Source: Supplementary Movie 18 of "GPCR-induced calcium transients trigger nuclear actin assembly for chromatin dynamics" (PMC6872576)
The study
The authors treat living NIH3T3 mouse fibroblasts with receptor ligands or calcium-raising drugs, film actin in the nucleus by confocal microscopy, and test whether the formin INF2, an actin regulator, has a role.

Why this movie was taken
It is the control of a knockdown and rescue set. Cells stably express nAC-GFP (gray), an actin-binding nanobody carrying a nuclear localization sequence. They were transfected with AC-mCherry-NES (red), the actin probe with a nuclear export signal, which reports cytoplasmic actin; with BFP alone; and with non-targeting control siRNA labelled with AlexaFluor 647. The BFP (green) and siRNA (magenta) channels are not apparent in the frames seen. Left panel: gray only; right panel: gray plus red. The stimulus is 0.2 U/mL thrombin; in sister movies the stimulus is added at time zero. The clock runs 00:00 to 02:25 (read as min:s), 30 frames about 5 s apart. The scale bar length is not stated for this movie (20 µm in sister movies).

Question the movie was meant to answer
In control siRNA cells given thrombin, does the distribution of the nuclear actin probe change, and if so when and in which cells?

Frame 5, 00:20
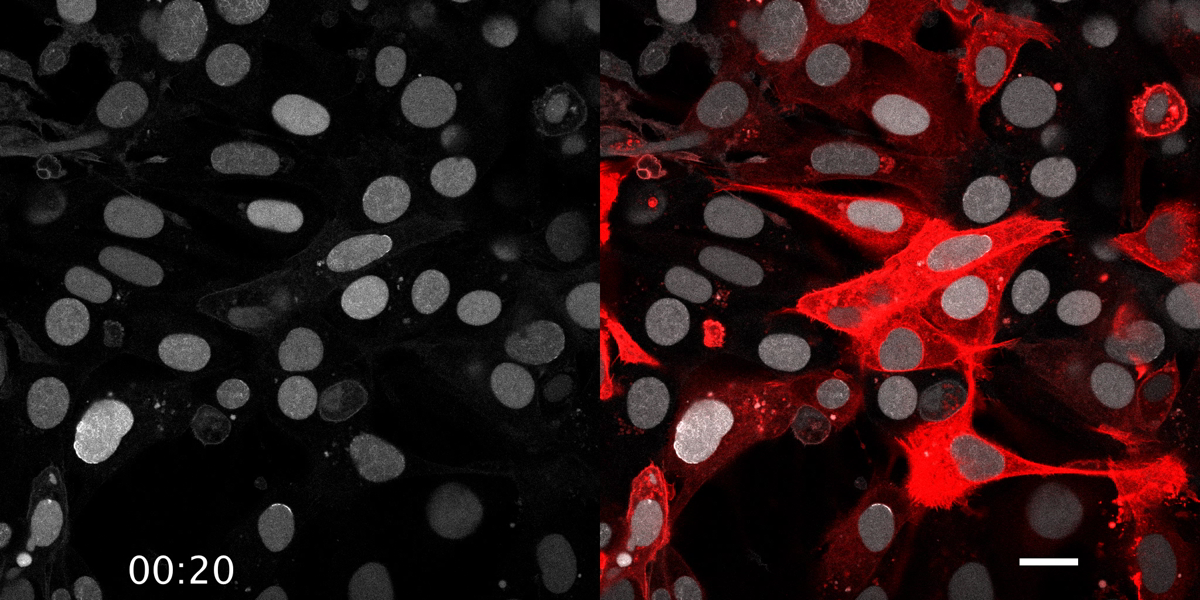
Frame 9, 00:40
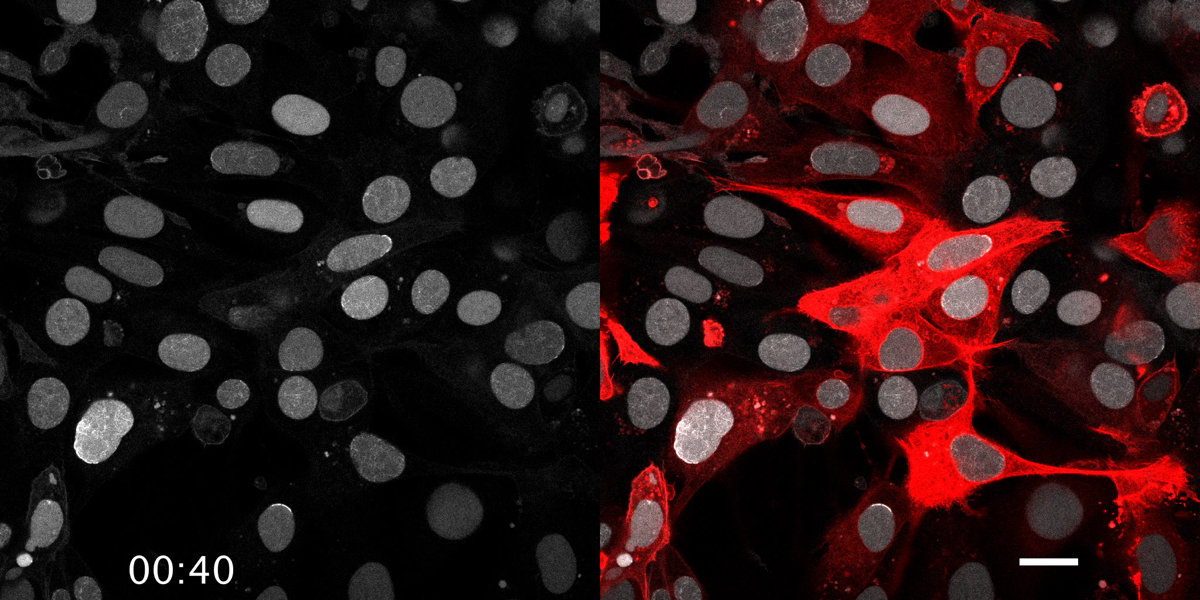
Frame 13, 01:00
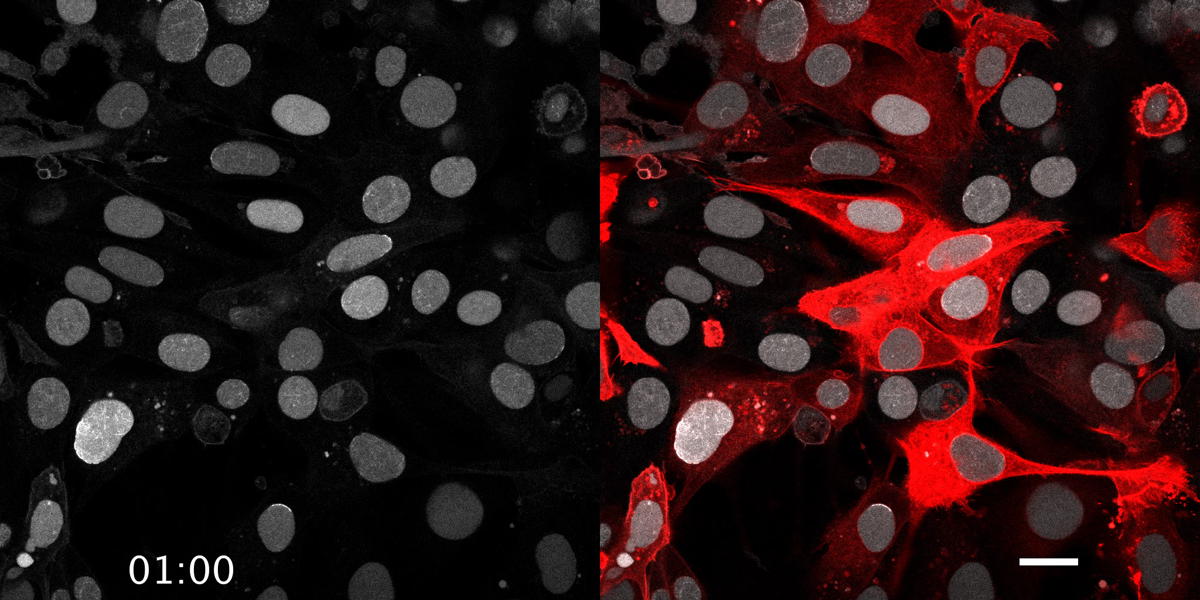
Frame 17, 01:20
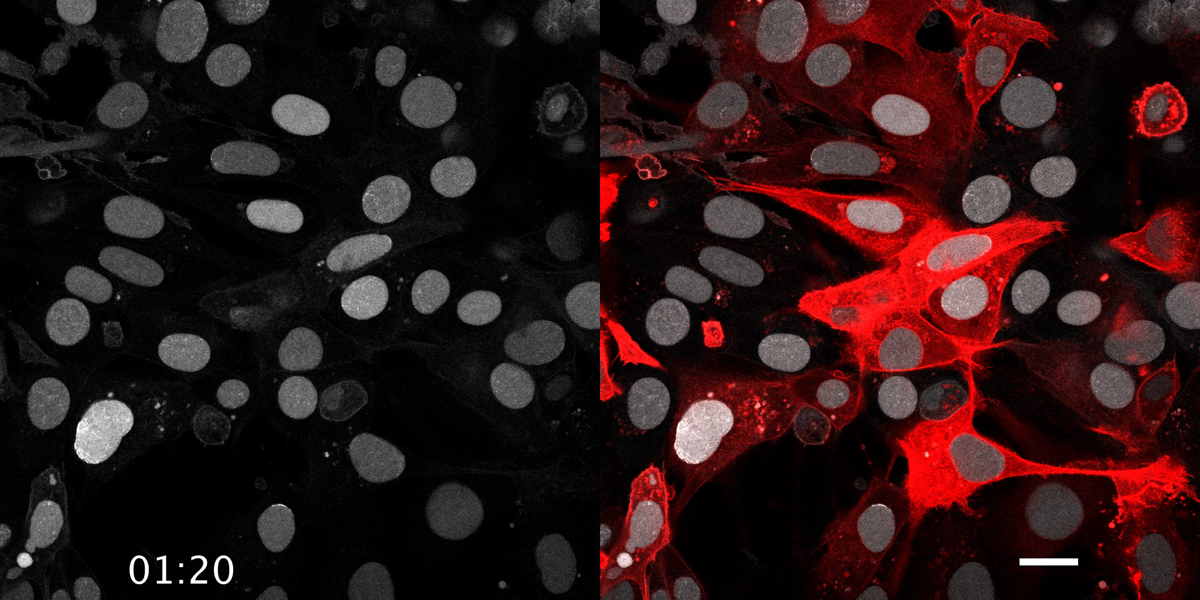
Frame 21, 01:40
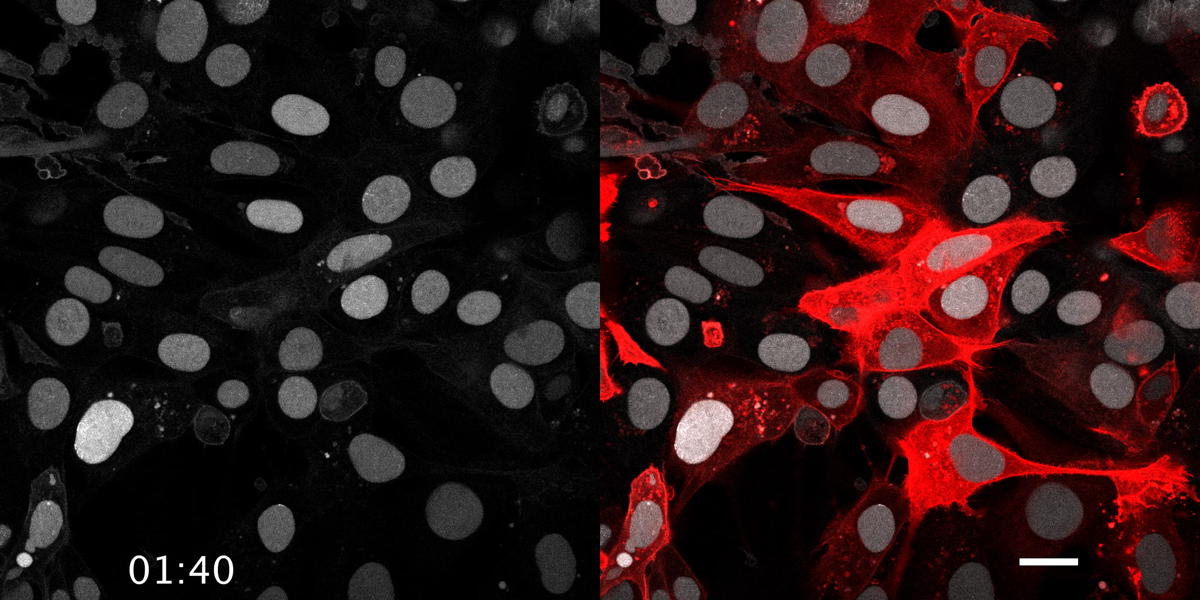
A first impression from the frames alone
Cytoplasmic and nuclear actin responses separate: a perinuclear actin rim cycles around nuclei that assemble nothing visible inside. Seen: AC-mCherry-NES gathers around these nuclei and fades on the usual schedule, while nAC-GFP inside stays even. Neighbouring cells show both responses. Established: INF2-dependent perinuclear actin is driven by calcium in other cells. Inference: these cells received and transduced the stimulus, so the block lies inside the nucleus. It could be less INF2 at the inner membrane, a weaker nucleoplasmic calcium rise, or a high level of the actin-binding probe buffering monomers. The probe explanation alone is weak, because the brightest nucleus in the field does respond.

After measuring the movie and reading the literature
Actin rim outside nucleus, little response inside
After thrombin, 2 of 12 fibroblasts with a clear actin rim around the nucleus showed little or no actin network inside the nucleus in the single optical section filmed, while the other 10 showed both.

Thrombin raises calcium in fibroblasts, which can switch on the formin INF2 and build actin in two places: a rim outside the nucleus and filaments inside it. The first reader saw two bright nuclei where only the rim seemed to appear.

The count is small. Of 12 nuclei in this field with a usable rim transient, 10 also respond inside and 2 do not. No z-stack, calcium signal or INF2 staining exists for these cells, so the cause is untested.

The rims are there. Around nucleus 10 the red probe climbs from about 55 to 76 by 00:50-01:00 and returns to 52; around nucleus 17 from about 131 to 169, settling near 148, unsaturated. Against the late baseline the rise is steepest at the envelope, as in neighbours. Against frames 2-3, which follow a focus shift, it is flat with distance, so narrowness rests on the late baseline. With INF2 silenced, 0 of 6 profiled nuclei show a rim, though some unprofiled ones give moderate nuclear scores.

Inside, reproducible structure scores 1.5 and 3.4, against 12-44 in the ten responders and about zero for the late null; away from the edge, 1.1 and 2.0. A half-strength neighbour's pattern would generally have been detected, a quarter-strength one might not. 'Little visible' is fair; 'nothing' is not, because both nuclei keep some frame-to-frame correlation and in absolute contrast match the weakest responder. Nucleus 10 is also 5-10 s late, so 'usual schedule' is approximate.

The interpretation, a block inside the nucleus, is partly supported. The rims suggest that the stimulus reached these cells. Probe level alone is not a good account, since an equally bright neighbour and the brightest nucleus respond, but relative contrast falls with brightness in the ionophore movie, so it may contribute. Filaments out of plane, or a weaker signal with a higher nuclear threshold, remain open.

Repeats are sparse: one weak case in the rescue movie, none secure in the two other control-siRNA movies.

The paper reports 20-30% of thrombin-treated control cells without nuclear filaments but, in the parts I read, never pairs this with the rim; a referee said the cytoplasmic response was never quantified. Its calmodulin result, later SUN2 work and T-cell work make such dissociation expected in kind. What is left as new is the pairing itself, in two cells.

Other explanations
1. One weaker calcium signal, with the nuclear response having a higher threshold. For: nucleus 10's rim is late and slow; 17 may respond faintly. Against: nucleus 10's rim ratio (1.47) is at least that of responders 22 and 27. About 25%; untested, no calcium readout.
2. Filaments out of plane. For: single section; the authors say the data are 2D plus time. Against: responders in the same plane show networks. About 15%; untested.
3. Bright unbound probe masking filaments, or probe buffering actin. For: both are bright; absolute contrast matches weak responder 9; absolute contrast rises with brightness here (rho 0.48, p 0.009), though noise also does; in movie 12 relative contrast falls with brightness (rho -0.49, p 0.025, n=21). Against: no relation with relative contrast here (rho -0.01, n=29); movie 12 absolute rho -0.04; equally bright 22 and brighter 33 respond; half-strength implants were mostly detected. About 15%, possibly contributing.
4. Red rim from focus or thickness. For: early focus shift; flat rise against frames 2-3. Against: peak at frames 11-13 and return with no comparable later shift, steep fall-off against the late baseline, no saturation, 0 of 6 profiled siINF2 nuclei. About 5-10%, higher for nucleus 17.
5. Transfection load. In Supplementary Fig. 2G the cell of 17 is strongly BFP-positive and that of 10 dimmer, beside strongly positive responders. Not explanatory.
Rivals can overlap, so the figures need not sum to one.

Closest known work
Nearest: PMC6872576 (source, opened). Same cells, probes and stimulus; nuclear assembly incomplete; nuclear calmodulin inhibition reduces it. What is left as new is only the per-cell pairing: 2 of 12 rim-forming control-siRNA cells with little nuclear response.
PMC11549082 (SUN2, EMBO Rep 2024, opened at passages): same NIH3T3 nAC system; SUN2 loss reduces calcium-driven nuclear actin; no cell-by-cell rim comparison in the passages read.
PMC5140269 (CaAR, eLife 2016, opened at passages): calcium-INF2 perinuclear/ER actin ring reversing within minutes; no nuclear-interior comparison in the passages read.
PMC10171864 (ARPC5/ARPC5L, T cells, eLife 2023, opened at passages): nuclear and cytoplasmic actin separate and only a subset of cells form nuclear actin; differs in Arp2/3, T cells and perturbation.
PMC12868199 (ERM proteins and the rim, 2026; search abstract only, not opened): INF2/calcium rim linked to the envelope.

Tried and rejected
Raw texture (CV) was too noise-limited for bright nuclei and lag-2 covariance was dominated by edges; replaced by split-frame covariance with a late null and implants. Rim ratio and nuclear score do not correlate across 20 red-positive nuclei (rho -0.06, p 0.81); ring contamination makes this weak evidence either way. Automated rim candidates rejected as drift, focus or off-schedule: main 6, 35, 38; movie 15 ids 20, 23, 28; movie 19 ids 6, 15, 20, 36. Movie 20 id 11 (rim 1.11, nuclear 6.2) was left unprofiled. Low-scoring 16, 19, 20, 24 and 8 carry too little red to test; 18 responds inside but its rim is 28% saturated.

